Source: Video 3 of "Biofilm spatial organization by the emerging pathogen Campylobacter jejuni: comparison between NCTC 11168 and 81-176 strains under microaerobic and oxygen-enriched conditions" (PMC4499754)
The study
The authors grow static biofilms of two Campylobacter jejuni strains in 96-well plates with a thin, gas-permeable polystyrene base, and use confocal microscopy to compare their structure, the effect of oxygen, and the role of the regulator CosR.

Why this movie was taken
It is one of four movies made to look at cell motility in and around biofilms after 48 h of cultivation, in two strains and at two depths. This one is most probably wild-type strain NCTC 11168 at the bottom of the well, probably grown in microaerobic conditions (5% O2). Green is Syto 9, a cell-permeable dye that binds nucleic acids, so it marks cells and any extracellular DNA. Single panel, 37 frames of 512 by 512 pixels, inverted confocal microscope, 40x water objective. The frame interval and scale of the movie are not stated.

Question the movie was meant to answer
Do any cells at this depth move during the recording, and if so, how many, how and where?

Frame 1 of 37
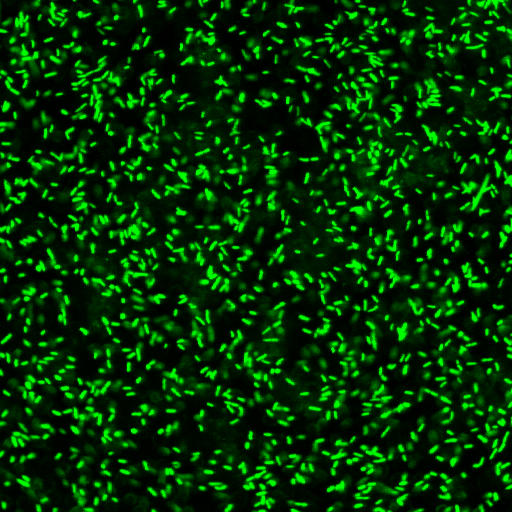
This is a 48-hour static biofilm of Campylobacter jejuni, a microaerophilic gut pathogen, probably wild-type NCTC 11168 viewed where it meets the well base. From other work, each cell is a slender, curved rod that usually carries a flagellum at each pole; rotating flagella drive corkscrew swimming, and they also help cells reach and hold a surface [PMC4148357]. Within a biofilm, contacts with the surface, neighbours and matrix, including extracellular DNA, can restrain that swimming. Because the base is gas-permeable, these deep cells are not necessarily starved of oxygen. The movie asks whether any of them still move.

At this moment the base carries a dense but open population: about 1,100 Syto 9-stained cells, mostly short rods lying flat. They point in all directions, so each takes up its own heading, attached or swimming, rather than packing into an aligned sheet. Small clumps and end-to-end pairs, perhaps recently divided cells, sit among cell-poor gaps that could give swimmers room. Blurred cells lie just outside the focal plane, and the faint haze may be more of them or extracellular DNA. Rods prevail over the coccoid forms typical of ageing or stressed cultures, but Syto 9 does not report viability, and one frame cannot separate anchored cells from swimmers.

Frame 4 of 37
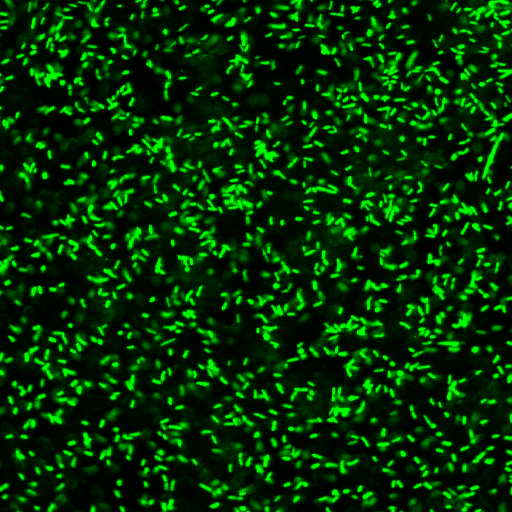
Most cells here are mobile, not held at the base. From each frame to the next, almost the whole population takes up new positions and headings, so that individual rods, pairs and small clusters can rarely be matched, while overall cell density stays about the same. A shared drift of the medium would have shifted neighbouring cells together and kept their pattern; the pattern is lost, so flagellar swimming is the likeliest cause, with cells entering and leaving the focal plane. Brownian tumbling or local stirring could contribute, and the unknown frame interval prevents any speed estimate. Many clumps are probably chance encounters, and the matrix here restrains most cells little.

One unusually long cell or end-to-end chain near the field's edge can apparently be followed. It first advances by more than its own length along its axis, hardly moves over the next interval while turning by some 15 degrees, then backs up along its axis by about half its length. Advance, stop and return look like a swimming reversal, although part of the cell lies beyond the field at the turning point and the recoil of a loose tether could look similar.

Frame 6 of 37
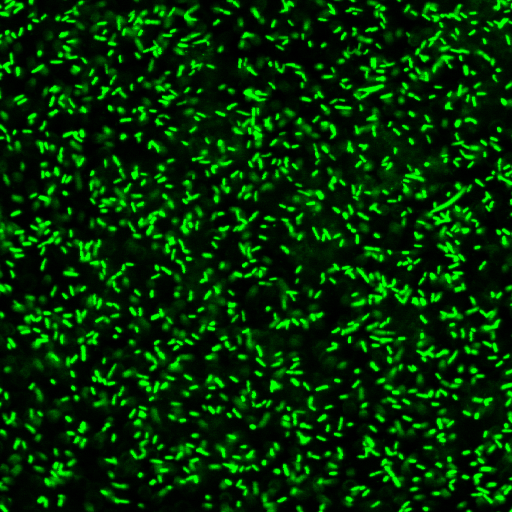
The population at the base keeps swimming, and it re-forms its local arrangement faster than the frames can follow. Clusters next to the open gaps at frame 4 are gone one frame later, rods occupy those gaps, and new clusters and gaps appear elsewhere by frame 6. Density looks unchanged, so arrivals roughly balance departures; nothing suggests dispersal or progressive attachment.

The long cell or end-to-end chain gives the clearest track. It advances by most of its length in each of two steps, in nearly the same direction and roughly along its own axis, while its body turns progressively. That resembles propulsion along a curved path more than random jostling, although a local current could carry and rotate it. Its continued travel makes the loose tether suggested earlier unlikely. Greater length probably slows reorientation, as drag on rotation rises steeply with length, so it stays recognisable while the short rods lose their identity between frames.

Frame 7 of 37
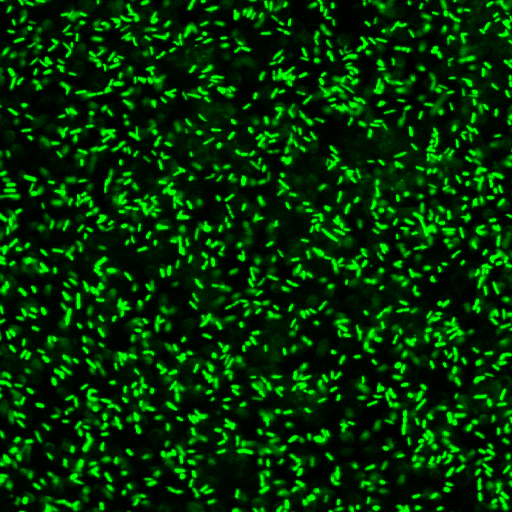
The population keeps swimming, and over this one interval the long cell or chain probably leaves the focal plane. At frame 6 it lay sharp and nearly straight above a small knot of short rods; now no sharply focused cell of that length is there or nearby. A faint, broad, elongated shape lies about one body length farther on in the direction it was travelling, tilted slightly from its last heading. It is probably the same cell continuing its run while rising or sinking out of focus. A shorter elongated cell meeting a clump close by is a poor match, being about half as long and turned steeply away from the path. Division is unlikely, as it should leave sharp fragments in line, though overlapping blurred neighbours could mimic the faint shape.

The short rods again re-form their arrangement, while a few faint, finely speckled patches of Syto 9 signal stay in place. That argues against movement of the whole field and suggests thin deposits on the base, perhaps extracellular DNA or cell debris, that are not holding the cells around them.

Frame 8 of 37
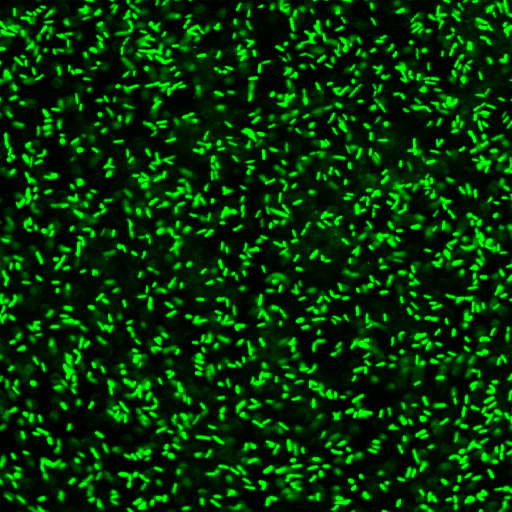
The population turns over again without any net build-up or loss. Almost none of the short rods or clumps can be matched to the previous frame, and the long straight rod or end-to-end pair among the lower cells has no convincing successor, yet cells remain about as dense and point in as many directions. At least one faint Syto 9 patch seems to persist while the rods over it are replaced, so cells probably move across a stationary deposit.

Most rods still have crisp outlines, so each moves little while the laser scans it, and the scrambling builds up between scans. That fits swimming, but with an unknown interval, Brownian motion could contribute more than the earlier notes implied. A group of broad, faint, roughly parallel shapes now appears among the sharp rods. They are probably cells just outside the focal plane, consistent with vertical exchange, though brief co-alignment of neighbours could be chance.

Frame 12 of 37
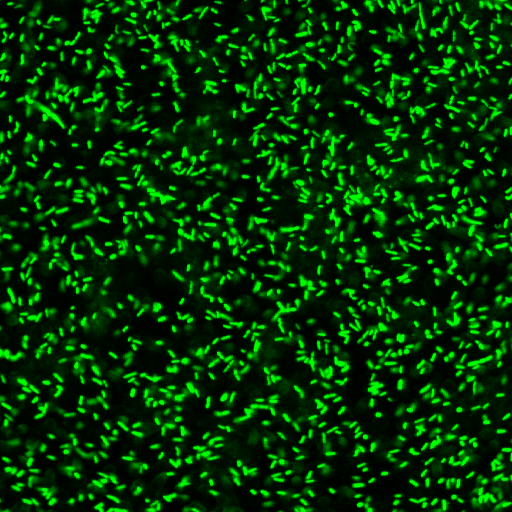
The base population remains mobile, and several elongated cells or unseparated chains, a few times the length of the ordinary rods, now show movement that the short rods reshuffle too fast to reveal. Near one side edge, a long cell apparently enters the field, blurs, then refocuses farther in at a steep tilt to its first heading. Another near the upper edge sharpens from a blur and travels roughly along its own axis over successive frames. A third, beside the opposite edge, brings one end into focus while the rest stays blurred, then fades again. These probable tracks support pitching and swimming through the focal plane. Their differing paths argue against one shared current, and axial travel favours flagellar propulsion over Brownian jostling, although local flow remains possible. In other work, C. jejuni elongates on entering stationary phase [PMC4485223]; the cause here is unknown.

There are now rare exceptions to the turnover. One oval, cell-bright body has kept its place in every frame so far, and a second, about two to three rod lengths from it, in most of them. Both rock by a few tenths of a rod length while swimmers pass over them, so they are probably cells held at the base, perhaps by one pole. Overall density still looks steady.

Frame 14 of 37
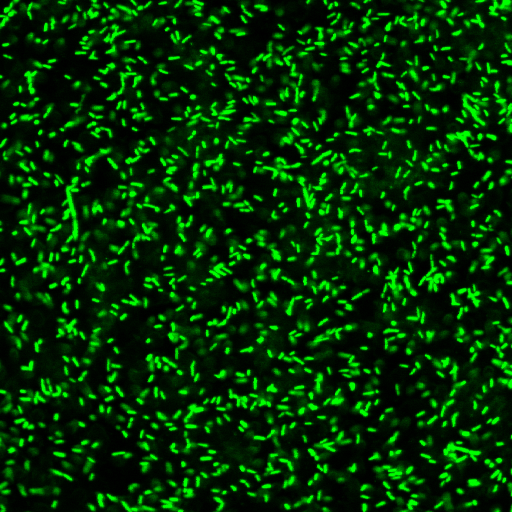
The base population is still swimming, and one very long cell or unseparated chain near the side edge now gives the best evidence of propulsion. It is probably the one that refocused inside the field by frame 12. It advances about one body length in each of two steps, travelling roughly along its own axis, while its body swings from oblique to nearly parallel with that edge. Length and sharpness change little, so it stays largely in the focal plane. Brownian jostling would rarely move so long a body this far along its axis twice running, so flagellar thrust is likely, though a local current could contribute. The bending path recalls the earlier track and could reflect drag near the base, unequal thrust from the two poles, or collisions.

Short rods around it are again unmatchable at similar density, while a tiny Syto 9-stained speck apparently stays put, which argues against drift of the whole field.

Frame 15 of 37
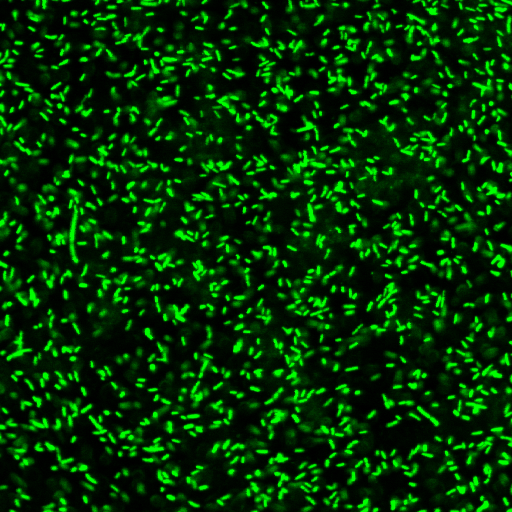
The base population keeps swimming, and the very long cell or unseparated chain near the side edge can be followed for another step, now a shorter one. It advances only about a third to half of its length, still roughly along its axis, and swings almost parallel to the edge. It may be pausing, meeting neighbours or dragging on the base. Its gentle bow also changes, apparently to the opposite side. C. jejuni bodies are helical, so rolling about the long axis during swimming could do this, although bending or a slight tilt would look similar.

The clump gathered around an elongated cell on the far side has gone, leaving sparser space, which supports brief encounters rather than lasting aggregates. Nearby lies a sharp elongated cell with a narrowing near its middle. It may be dividing or be an end-to-end pair, but cannot be matched confidently to the clump's long cell. The faint speckled deposit persists while the short rods around it are replaced, at similar overall density.

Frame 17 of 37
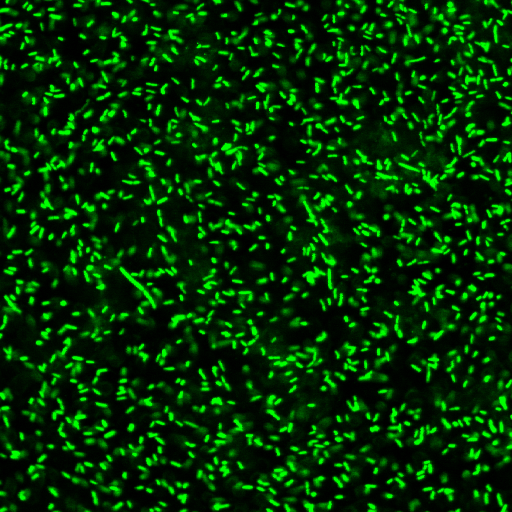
The base population keeps swimming, and the very long cell or unseparated chain near the side edge now turns into the field and regains its stride. It first advances about half its length while swinging roughly 40 degrees away from the edge, its leading end sweeping wider than its trailing end. It then slides nearly a full length along its axis with hardly any turning, so its rear ends up about where its front had been. Slow while turning and fast when straight suggests that the shorter step at frame 15 was part of a reorientation, not lasting attachment. Steady thrust along the body explains the straight step best. The turn could come from unequal polar flagella, a collision or local flow. The bow flattens, perhaps through rolling or flexing.

Short rods refill the sparse space around the narrowed cell of frame 15, which has no certain successor, while a tiny stained speck nearby stays almost fixed. The field itself is therefore not drifting, and cell density remains similar.

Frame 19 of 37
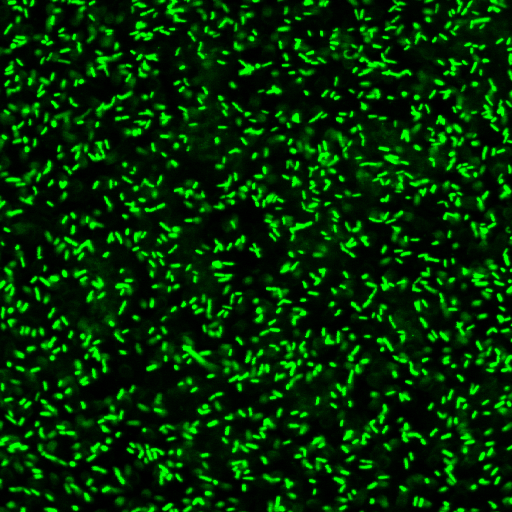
The base population keeps swimming, and the very long cell or unseparated chain now holds a nearly straight run before apparently pitching out of the focal plane. It first advances slightly more than its own length along its axis. It then moves most of a length further the same way, its rear ending close to where its front had been while its heading swings gently, by perhaps 10 degrees. Together with the straight step just before, this makes three similar steps in a row, which sustained flagellar thrust explains better than Brownian jostling, although a steady local current remains possible. By frame 19 the rear is still sharp but the leading part fades into a blur and the cell looks shorter, so it is probably tilting rather than shrinking or dividing.

The short rods and their knots reshuffle completely again at similar density, while a tiny stained speck lies almost where it was at frame 17, so the field itself is not drifting with the cell.

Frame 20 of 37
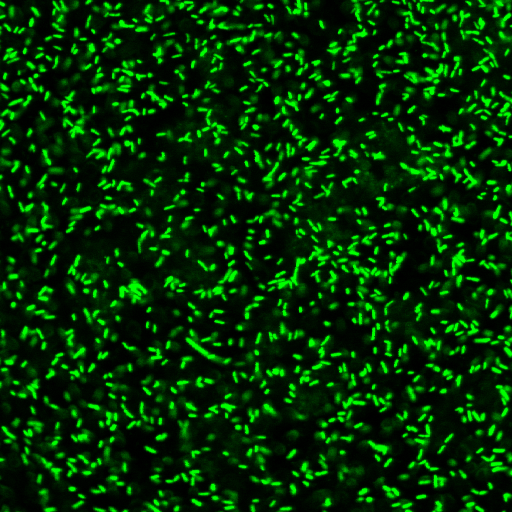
The very long cell or unseparated chain interrupts its run and levels out, while the short rods around it keep swimming. Its rear end shifts by only a small fraction of the body length, sideways and slightly back, after three steps of most of a length or more. The leading half, blurred at frame 19, is now sharp and the cell shows its full length again. This supports tilting over shrinkage or division, but the cell did not leave the focal plane as frame 19 suggested.

The stop also weakens the idea of a steady current carrying it. Flagellar thrust may have paused or begun to reverse, or the front may have met the base or neighbours. The body is now clearly bowed, its front half angled away from its rear half, which could reflect flexing against such a contact or a helical body rolling into view.

Short rods again cannot be matched, and a new knot of them appears nearby, while overall density holds.

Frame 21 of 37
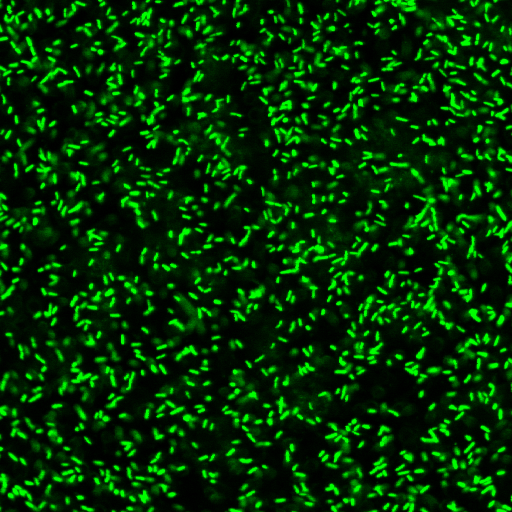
The base population keeps swimming, and the long cell or unseparated chain that stopped at frame 20 probably backs up while leaving the focal plane. No sharp cell of its length remains there or ahead of it. A broad, dim elongated shape now lies behind and to one side of it. The centre of that shape is almost one body length from where the cell's had been, mostly backward but also about half a length sideways, and its axis is tilted some 25 degrees from the cell's. If this is the same cell, it backed up while swinging, and the pause was the start of a reversal, which would argue against a steady current carrying it. C. jejuni usually has a flagellum at each pole, and other work shows it reverses by switching which flagellum wraps around the body and which pushes from behind [PMC7332011]. Blurred short cells overlapping by chance could look similar, and the sideways offset makes the match more tentative.

Elsewhere the short rods again cannot be matched. A compact knot on the far side has gone, leaving cell-poor space nearby, while loose clusters appear elsewhere at similar overall density. Faint speckled Syto 9 patches stay roughly in place, so the field itself has not shifted.

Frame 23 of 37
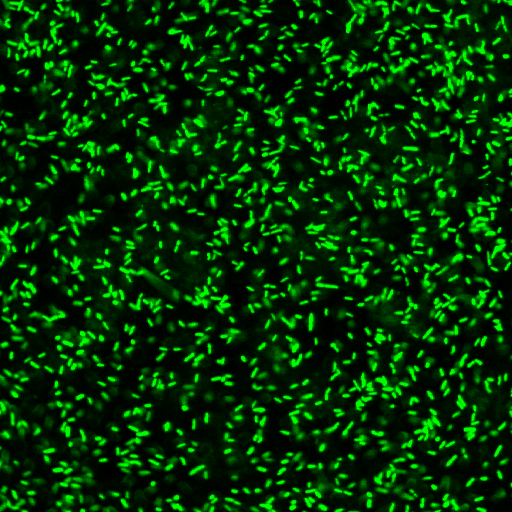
The long cell or unseparated chain probably keeps swimming in reverse just outside the focal plane, while the short rods around it reshuffle. The dim shape seen at frame 21 persists as one elongated body, narrower and partly back in focus one frame later, so it is unlikely to be a chance overlap of blurred short cells. It first shifts about half its length along its axis, continuing the backward direction, then about a third of its length while turning roughly 25 to 30 degrees, its leading end swinging wider. This strengthens the case for a reversal, with the former rear pole now leading, and repeats the slowing during a turn noted at frame 17. The identity across the defocused frame is still not certain, and local flow could contribute.

The crowded arc of short rods on the far side breaks up, and the cell-poor gap beside it refills at similar overall density, so neither was a stable biofilm structure.

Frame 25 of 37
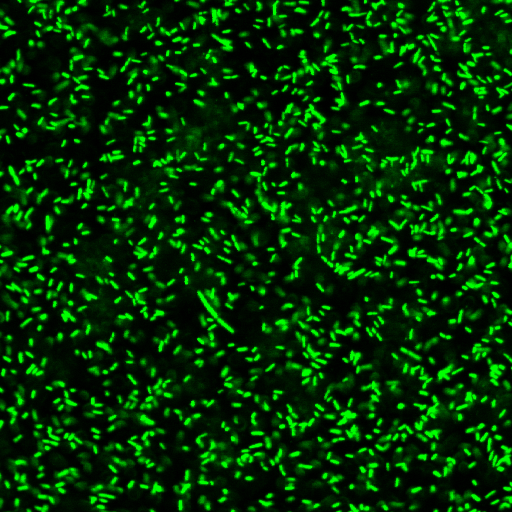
The long cell or unseparated chain levels out, then probably reverses again and runs along the base. It first shifts only about a fifth of its length while turning roughly 10 degrees and regaining sharp outlines. It then advances about a full length away from the nearest side edge, its rear ending close to where its front had been. Its full length is back, so the dim shape at frame 23 was probably this one tilted or defocused body. The body turns too little to have swapped ends, yet it now travels opposite to its path at frames 21 to 23, so the original front pole is probably leading again. A second change of direction without turning round fits a cell with a flagellum at each pole better than steady flow, provided the dim shapes were this cell.

The short rods reshuffle again at similar density. Some now line up tip to tail along curved rows on the far side; the clearest, about a quarter-circle, was absent one frame earlier. These could be flexible unseparated chains, cells following a common curved path, or chance alignment. Such sudden assembly argues against a settled biofilm structure.

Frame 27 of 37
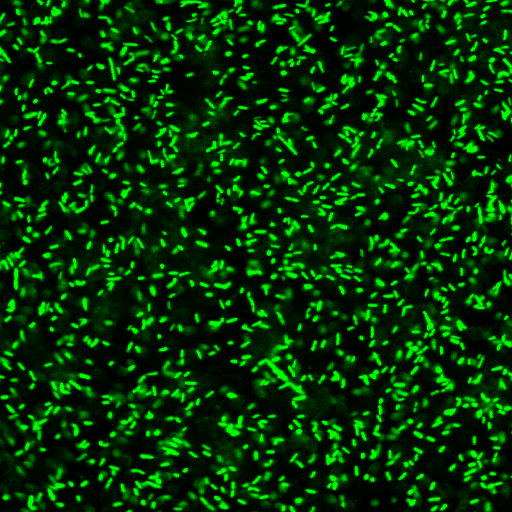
The long cell or unseparated chain keeps running deeper into the field, probably under sustained flagellar thrust. It advances about a full length, then most of a length, its rear each time ending near where its front had been; with the step before, that makes three long strides in the same general direction. Its body swings roughly 20 degrees one way, then most of the way back, and dims slightly before sharpening again. That could be a wobble from its helical body, slight pitching through the focal plane, or jostling by neighbours. The slow-turn, fast-straight pattern noted earlier is therefore not strict: this cell can reorient moderately without slowing. Short rods now touch both its ends, but whether they obstruct it is not yet clear.

The quarter-circle of short rods had already gone one frame after it appeared, making chance alignment more likely, although a flexible chain could have swum away. Elsewhere, the short rods again cannot be matched, at similar density.

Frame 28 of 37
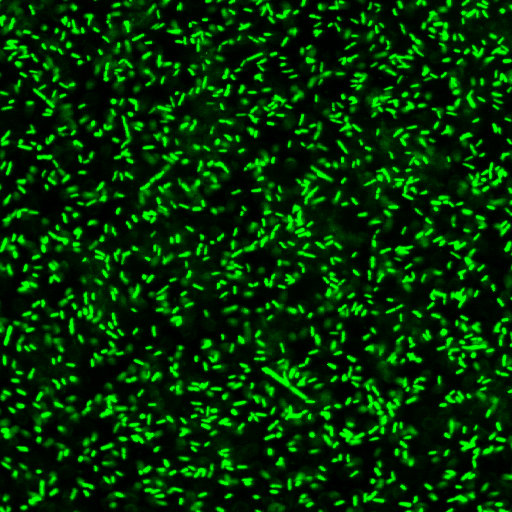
The long cell or unseparated chain stops after its three long strides, while the short rods around it keep swimming. Its midpoint shifts by only about a fifth of its length, partly along its axis and partly sideways, as the body turns roughly 10 degrees and looks slightly longer and sharper, probably because it has levelled out. This repeats the stop at frame 20 and again favours intermittent thrust over a steady current. Short rods still lie at its front and along its side, but in a changed arrangement. Collisions could therefore have slowed it, and a pause before reversal is equally possible; one step cannot separate these.

Another elongated, apparently segmented body comes into view on the far side of the field, suggesting either an unseparated chain or chance end-to-end alignment. The star-shaped knot of short rods near the opposite edge is gone, while faint Syto 9 patches stay roughly in place and overall density holds.

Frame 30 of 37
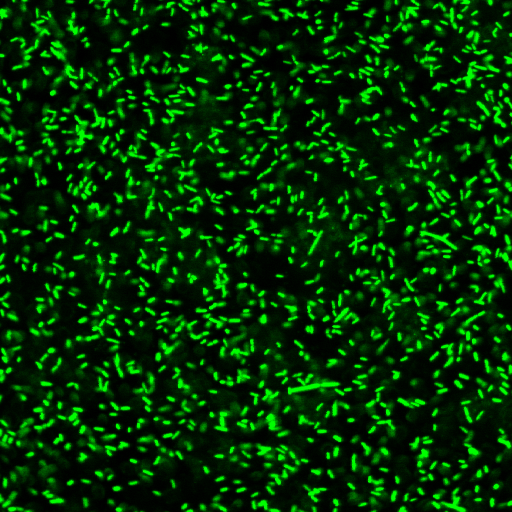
The long cell or unseparated chain prolongs its stop into a slow turn, while the short rods around it keep swimming. Its midpoint first shifts about a third of its length as the body swings roughly 35 degrees, then about a fifth as it swings perhaps 10 degrees further the same way. Both ends move, so it is not simply pivoting on an attached pole. The small net shift continues its earlier direction of travel, so the reversal considered at frame 28 is not seen. Short rods remain crowded along one flank; their pushes, uneven flagellar thrust or Brownian rotation could all turn it.

A narrowing now shows about two-thirds along the body, which could be a division site or a short rod abutting its end. Two elongated cells appear beyond it, one forked where another cell seems to touch it, but neither can be matched backward. A tiny stained speck stays put and overall density holds.

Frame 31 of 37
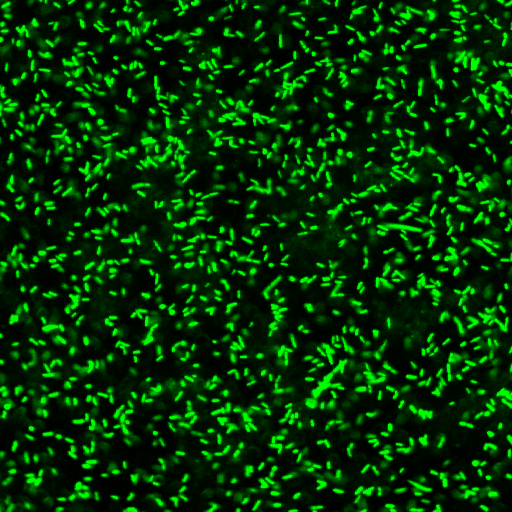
The long cell or unseparated chain keeps turning instead of resuming its run, while a second one makes a long stride. The first swings roughly 40 degrees, and its midpoint shifts only about a third of its length. Both ends move, so no pole is anchored. Short rods crowd one flank and touch its ends, so collisions or uneven flagellar thrust could drive the turn. The narrowing seen at frame 30 is no longer distinct; with rods overlapping the body, a division site remains unproven.

The forked elongated cell probably advances about one body length, roughly along its axis, its rear ending close to where its front had been, while turning about 20 degrees. Its fork is gone, so a separate cell had probably been touching it. These differing movements favour independent flagellar propulsion over one shared current. Short rods again cannot be matched, overall density holds, and a tiny stained speck stays nearly fixed.

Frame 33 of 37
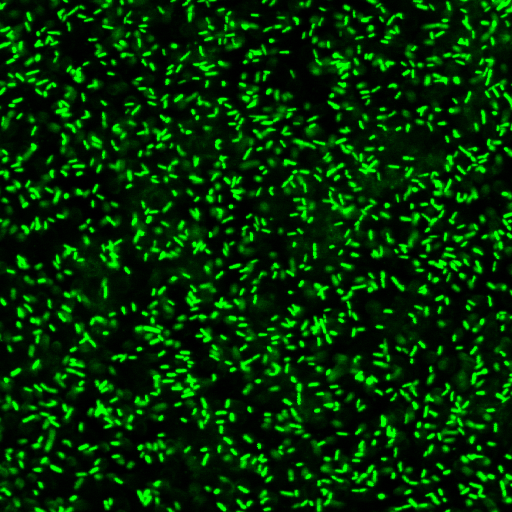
Both long cells or unseparated chains leave sharp focus, while the short rods around them keep swimming. The second one, which made the stride at frame 31, probably advances most of a body length along its axis with little turning. By frame 32 it is broader and dimmer, and by frame 33 it has no convincing successor. A glide with fading focus suggests flagellar thrust carried it along the base as it pitched or rose out of the plane, although local flow could also do this.

The first, which had been turning slowly among crowded short rods, vanishes within one frame. A broad, dim shape lies near its old place at frame 33, perhaps the same cell defocused, but overlapping blurred neighbours could look similar. The short rods that crowded it have also dispersed, so that group was not a stable aggregate. A tiny stained speck nearby stays almost fixed and sharp, which argues against field drift or a large focus shift. Overall density holds.

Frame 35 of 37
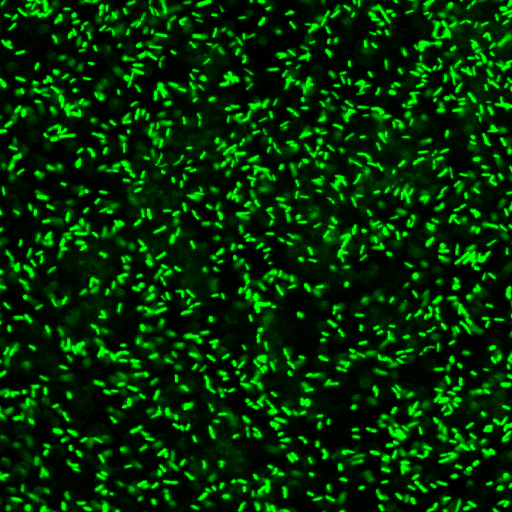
The base population keeps swimming, and groups that look organised last less than one frame interval. A loose stack of short, parallel rods at frame 33 has dispersed by frame 34, so it was probably a chance alignment rather than a side-by-side attachment. By frame 35 other knots have formed, and a cell-poor gap has opened beside one of them, at similar overall density.

Long cells or unseparated chains still pass through the focal plane. One appears partly sharp among the short rods at frame 34 and is gone by frame 35. Another, a dim, bowed body at frame 34, is probably the oblique long cell that is sharper and only slightly displaced at frame 35, which suggests levelling or sinking into focus rather than a run. Neither can be securely identified with the two long cells lost at frame 33.

Faint speckled Syto 9 patches stay put beneath this turnover, again consistent with deposits on the base that do not hold the cells above them.

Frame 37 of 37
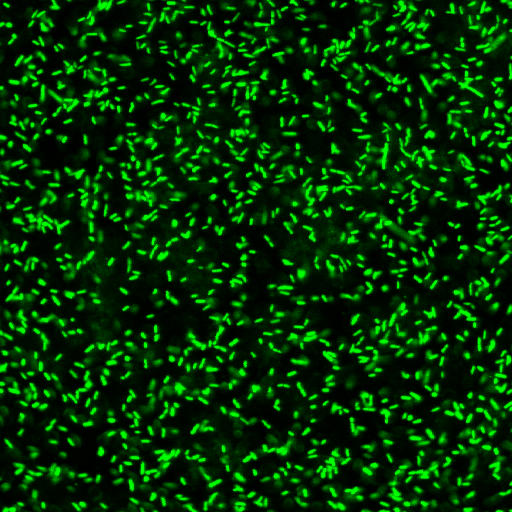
The base population is still swimming as the recording ends, with no sign of settling into a fixed layer. A row of short parallel rods at frame 36 is gone one frame later, and rods have entered the cell-poor gap of frame 35. The count stays near 1,140 cells per frame from start to end, so exchange is balanced. Several long cells or unseparated chains share the upper side of the field, some sharp, others broad and dim, pointing in different directions; they probably swam or tilted into the plane. Lower down, a thin oblique one seems to keep nearly the same place and tilt from frame 36 to 37, though overlap makes the match tentative.

Over the whole recording, hardly any cells can be found again within a body length one frame later beyond what chance gives. Instead, short rods that keep their heading turn up more often than expected about 3 to 7 body lengths farther along their own axis, and farther still after two frames. Brownian motion would not carry rods that far along their axis with heading kept, so flagellar swimming is the best explanation. Only two cells are clearly held: the neighbouring oval ones noted at frame 12, present in almost every frame. Faint deposits and specks also stay fixed. Speeds stay unknown without the frame interval.

